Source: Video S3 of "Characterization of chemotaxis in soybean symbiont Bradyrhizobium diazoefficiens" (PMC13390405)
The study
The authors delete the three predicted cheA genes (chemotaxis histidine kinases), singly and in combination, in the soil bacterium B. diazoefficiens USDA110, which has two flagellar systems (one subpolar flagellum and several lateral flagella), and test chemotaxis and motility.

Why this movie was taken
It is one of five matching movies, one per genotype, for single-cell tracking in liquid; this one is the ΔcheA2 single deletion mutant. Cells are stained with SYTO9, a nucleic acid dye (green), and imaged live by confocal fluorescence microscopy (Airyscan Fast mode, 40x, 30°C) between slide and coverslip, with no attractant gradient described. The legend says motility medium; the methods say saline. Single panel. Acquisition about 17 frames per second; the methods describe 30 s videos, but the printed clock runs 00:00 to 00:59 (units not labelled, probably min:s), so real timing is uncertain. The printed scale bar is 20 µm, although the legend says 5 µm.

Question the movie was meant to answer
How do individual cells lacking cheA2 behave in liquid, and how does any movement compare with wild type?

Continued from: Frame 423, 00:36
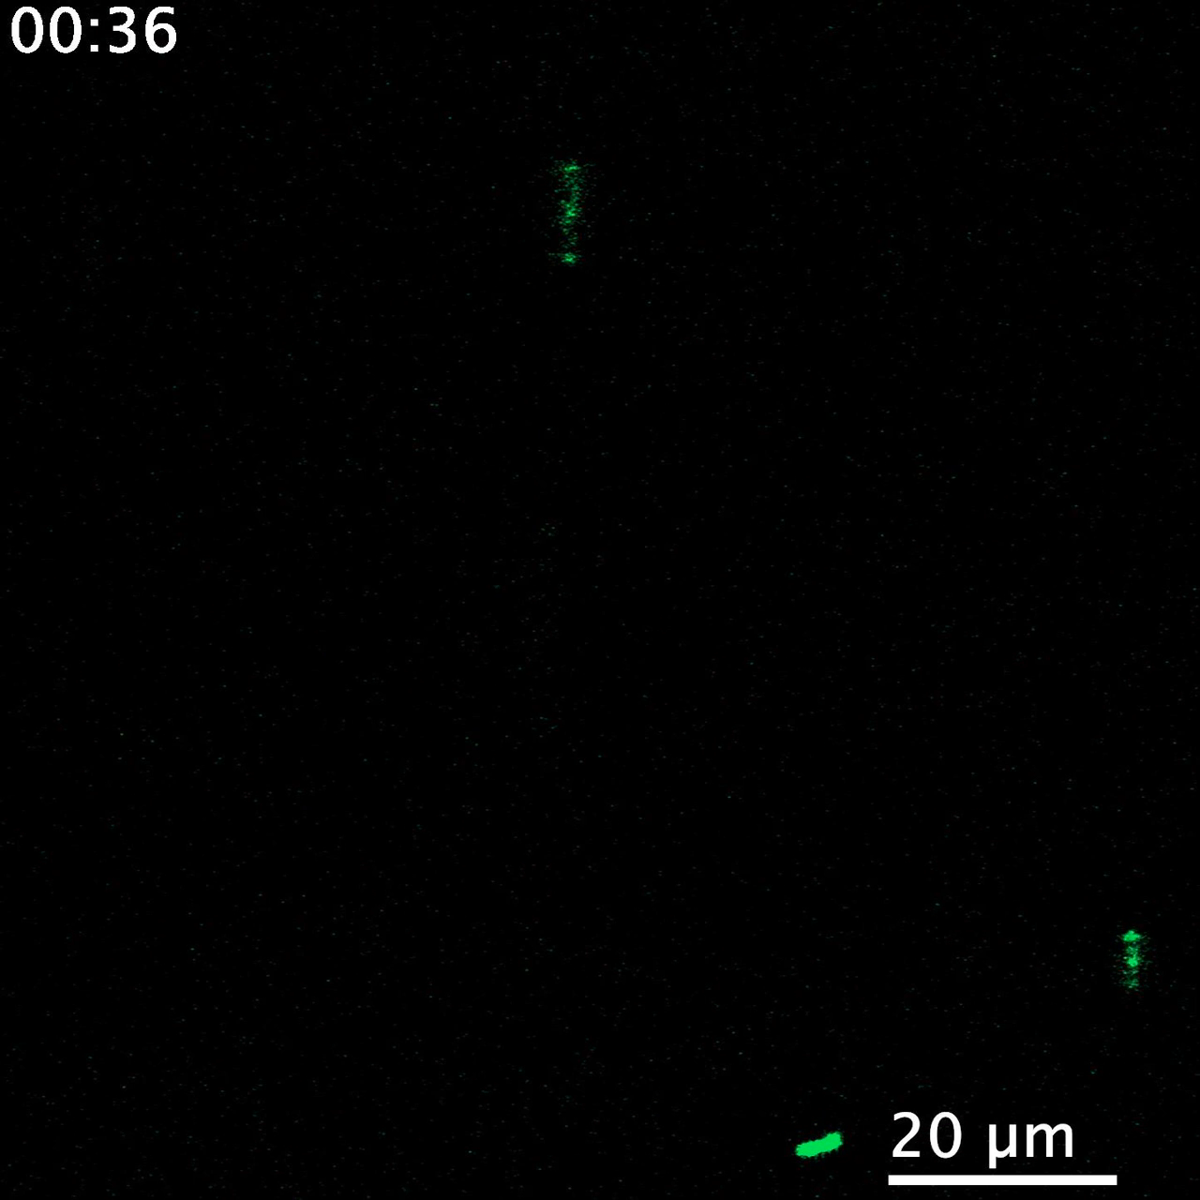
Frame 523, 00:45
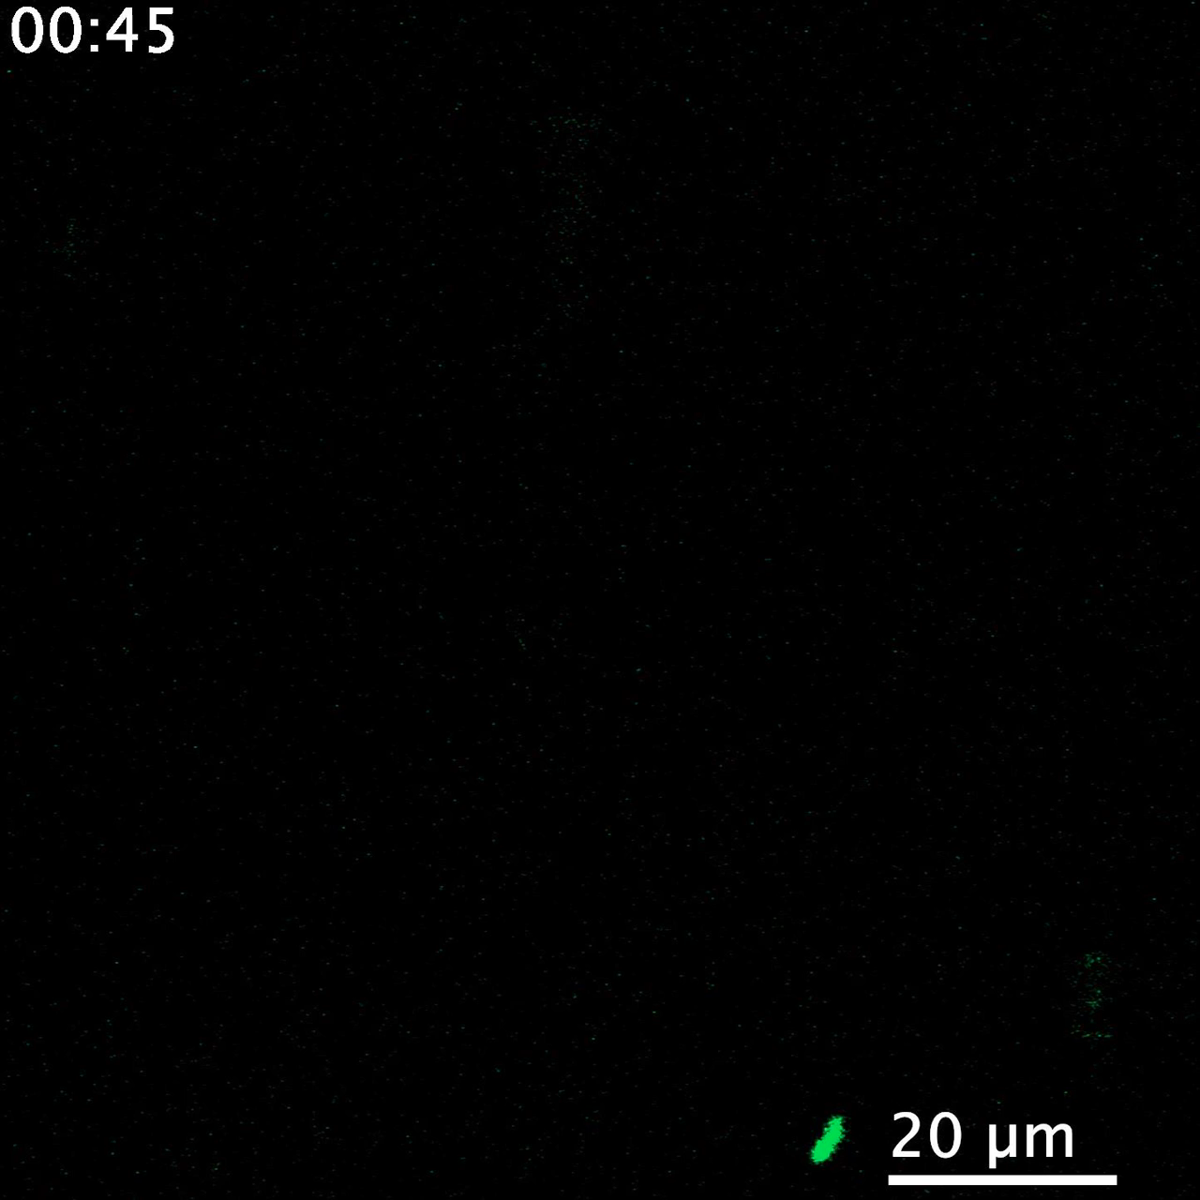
The cells still make no run, but the sharp rod now looks more confined than its neighbours. It swings its long axis by about 45° over 9 s and stays in focus, yet its centre ends only about 1 µm away, when free diffusion would typically carry it around 3 µm. I earlier likened its rocking to a free rod's; hindered diffusion beside the glass, or a loose flagellar tether, now seems likelier. Its outline once breaks into jagged streaks, so it probably wobbled within a single scan. Thermal motion can do that, and so can a turning motor.

The other cells change depth. The formerly bright cell fades almost to background, staying within about 2 µm laterally, and the faint cell dims within about a second, then drifts about 4-5 µm overall. The rod stays bright, which argues against general bleaching. A dim cell brightens near the far edge, shifts about 2.5 µm and fades, too slowly for a swimmer. It emerges where the compact neighbour had faded earlier, so it is probably that cell, still resident after half a minute. So swimming remains rare here, though a brief passage could be missed.

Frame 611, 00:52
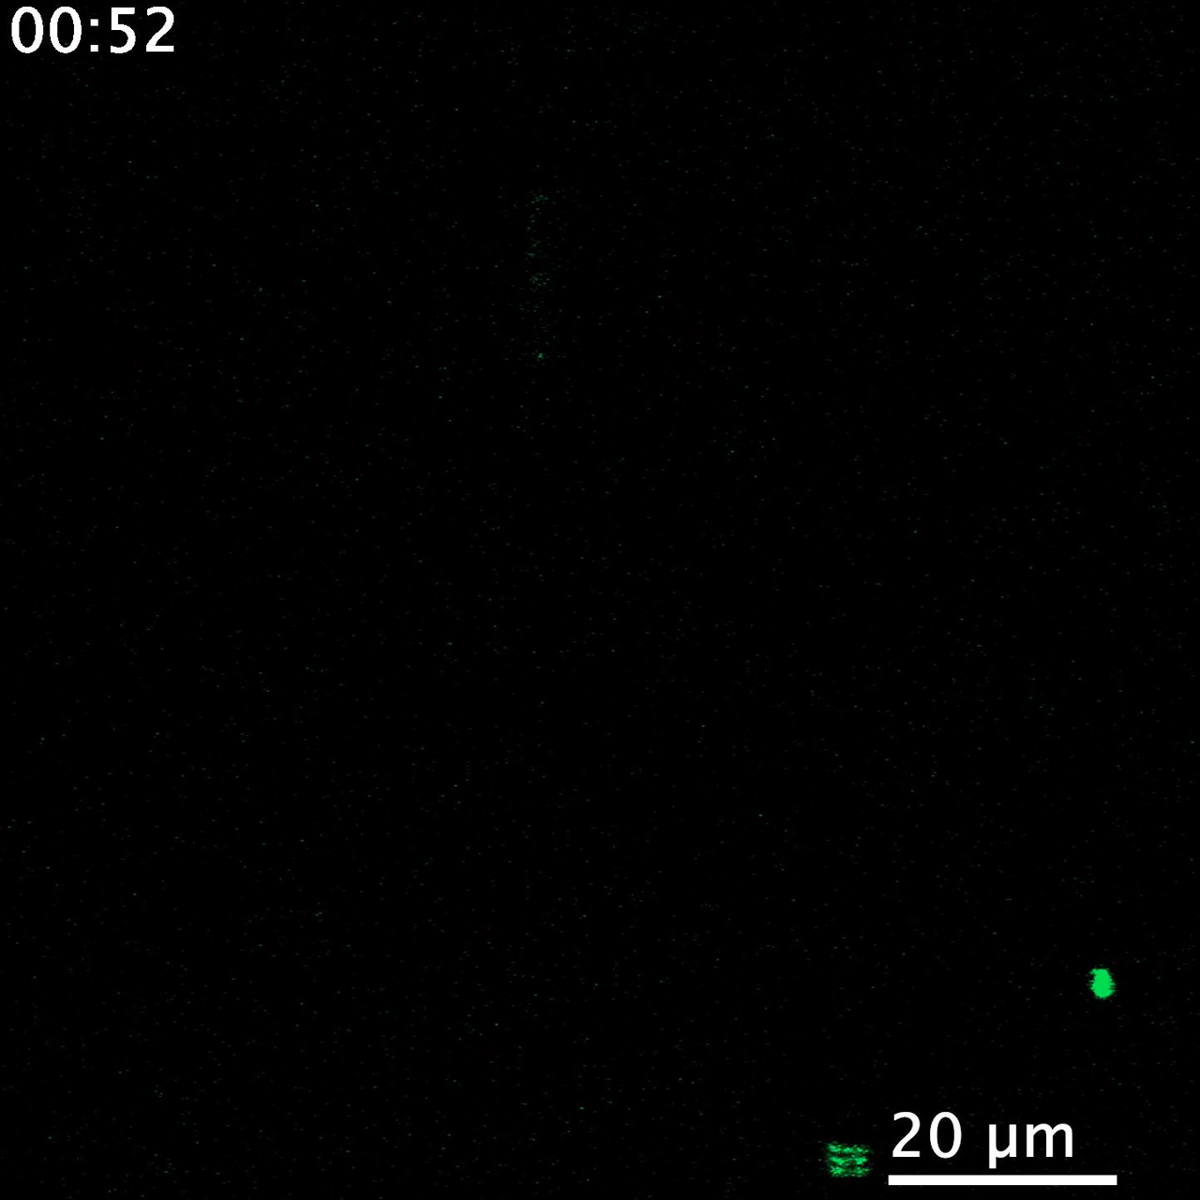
A third ΔcheA2 cell now probably swims past, while the residents stay put. It rises from nothing to a sharp, bright spot far from any edge, then fades, all in about two-thirds of a second, and slides some 4 µm steadily one way as it does so. That is at least 6 µm/s within the plane and over three times the Brownian distance. Residents take seconds to drift in and out of focus, so it was probably cutting steeply through the focal plane.

The sharp rod now looks freer than I suggested. It has moved about 2.6 µm in 7 s by the clock, close to the Brownian expectation, and its long axis has turned by some 60°. In the last second or so it dims and splits into three bands, as other cells did on leaving the focal plane. That weakens my case for a tether or confinement beside the glass, although a loose or temporary attachment remains possible.

The faint cell does the reverse, brightening and contracting from about 7.5 to below 3 µm while ending only about 1.3 µm away. Its recovery confirms that it had lost focus, not SYTO9 signal, and again points to independent vertical movement. The formerly bright cell remains very dim.

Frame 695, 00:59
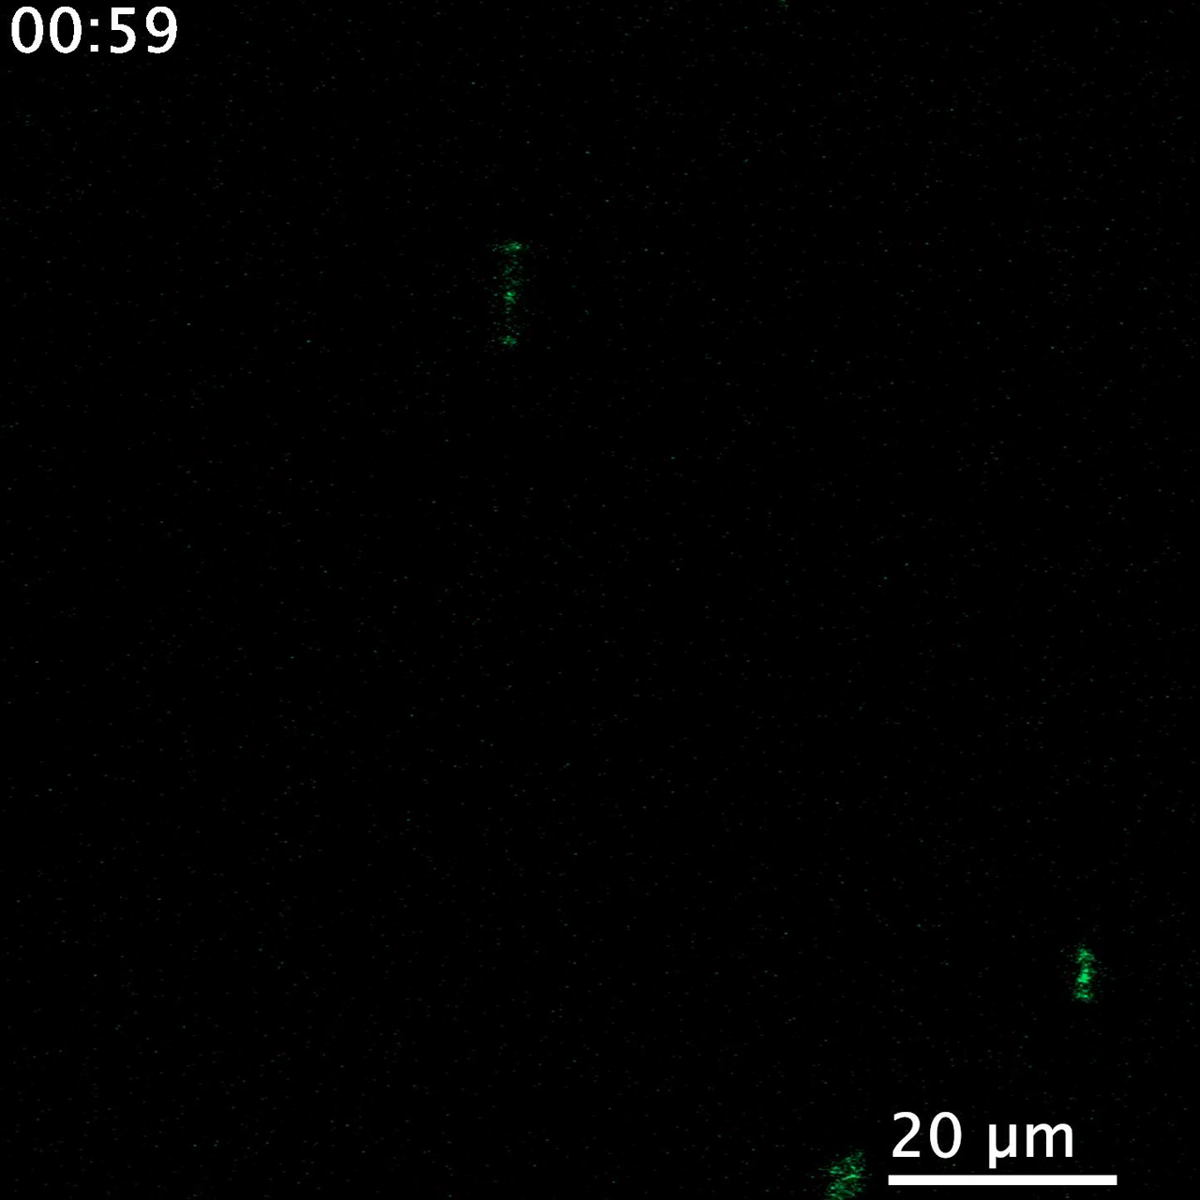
A ΔcheA2 cell swims through and turns sharply. It rises into focus near one edge, advancing at only about 4 µm/s within the plane, almost halts for a fraction of a second, then leaves at roughly right angles at about 8 µm/s, covering some 5 µm one way before it blurs at the edge. That last leg is about four times the Brownian distance, so it was propelled. Wild-type cells reorient by run-reverse, run-reverse-flick, with its near right-angle turn, and tumbling (PMC4823718). A slow-down followed by a right-angle turn resembles these, and would mean that CheA2 is not essential for turning. But a cell pitching out of the plane, or meeting the glass, could look alike. A fainter cell seen nearby a few seconds later stays within about 2 µm for over a second, so it was probably a drifter.

The residents still diffuse. The faint cell, recently sharp, blurs within about a second, partly recovers and ends 1.7 µm away; the formerly bright cell regains some signal and shifts about 3 µm, mostly late; the banded rod slides against the edge. All are near the Brownian expectation for 7 s.

Overall, CheA2 is not essential for propulsion, and swimmers leave quickly, so resident non-swimmers dominate what can be tracked. Whether its loss changes turning, speed or the swimming fraction requires many tracks compared with wild type.

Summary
*B. diazoefficiens* swims when ion-driven motors rotate its flagella. In well-studied bacteria, CheA signals through CheY to change motor direction or speed, so it steers rather than powers. In this sparse ΔcheA2 sample, most trackable cells behaved as passive rods, jostling and rotating without sustained runs. The freest diffuse at about 0.5 µm²/s, close to theory for such a rod; the longest sharp rod is about four times slower, probably from its size and hindrance near the glass. The originally banded cell, if followed correctly, ended only about 8 µm from its start after 59 s.

Two cells clearly swam on extended courses: one crossed nearly straight at about 12 µm/s near 00:05; another appeared mid-field near 00:22, travelled some 65 µm at about 18 µm/s while bending its path by about 50°, and left across the edge at 00:26. A third probably cut through the focal plane near 00:51, and a fourth slowed, turned by about a right angle and left at about 8 µm/s near 00:53. Cells also changed depth independently. The banded cell shortened from about 10 µm at 00:00 to 4.4 µm at 00:08, lengthened by 00:14 and was dim and long again at 00:59; this reflects defocus, not growth.

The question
Partly answered. At least three cells lacking CheA2 swim, so CheA2 is not essential for propulsion; the run at 00:22-00:26 is the decisive evidence. Most residents show no sustained swimming, as 00:00, 00:08, 00:14, 00:32 and 00:59 illustrate, but swimmers leave quickly, so this overstates the non-swimming fraction. Nothing seen here distinguishes absent from stopped flagella, or shows which system drove the swimmers.

The matching wild-type movie is also a mixture: many passive residents with swimmers passing through. Followed the same way it gives some two dozen swimming tracks, with a median near 13 µm/s and the fastest near 22 µm/s, so the best ΔcheA2 swimmer is within the wild-type range. Swimmers are rarer here (two tracks by the same criterion, four by eye), but this field holds about half as many cells, and the ΔcheA1ΔcheA2 movie, which also lacks CheA2, gives seven, up to about 25 µm/s. One field per genotype cannot tie the scarcity to cheA2, and turning cannot be compared. No gradient is present, so chemotaxis is not tested. At 17 frames per second the speeds would be about 1.4 times higher, and a 30 s recording would double them; the residents' diffusion fits the printed clock and the 20 µm scale better.

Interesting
1. Swimming looks nearly all-or-none: a few fast cells among passive residents, and wild type shows the same contrast. Flagellar assembly, motor activity or damage during preparation could differ between cells. I am fairly sure of the contrast, not its cause. Stain flagella and membrane potential alongside tracking, in wild type and mutant.

2. Two swimmers changed direction differently: one bent smoothly without slowing to a stop, the other almost halted and left at about a right angle. Wild-type cells curve, reverse, flick and tumble (PMC4823718), so CheA1 or CheA3 might still control turning, but glass drag, pitching out of the plane or thermal reorientation could do it. Confidence is low with two events. Track many cells in three dimensions, away from glass, in single, double and triple cheA mutants, and in strains with only one flagellar system.

3. One sharply focused rod is about 4 µm long at 00:32, against about 2.4 µm for another at 00:08, and the swimmers look about 2 µm or less when in focus. The long rod could be approaching division, and short cells could be tilted or younger. The size difference is moderately secure; a division stage, or a link between short cells and swimming, is a guess. Membrane staining with z-stacks would reveal septa and true length, and whether motility varies with cell cycle.

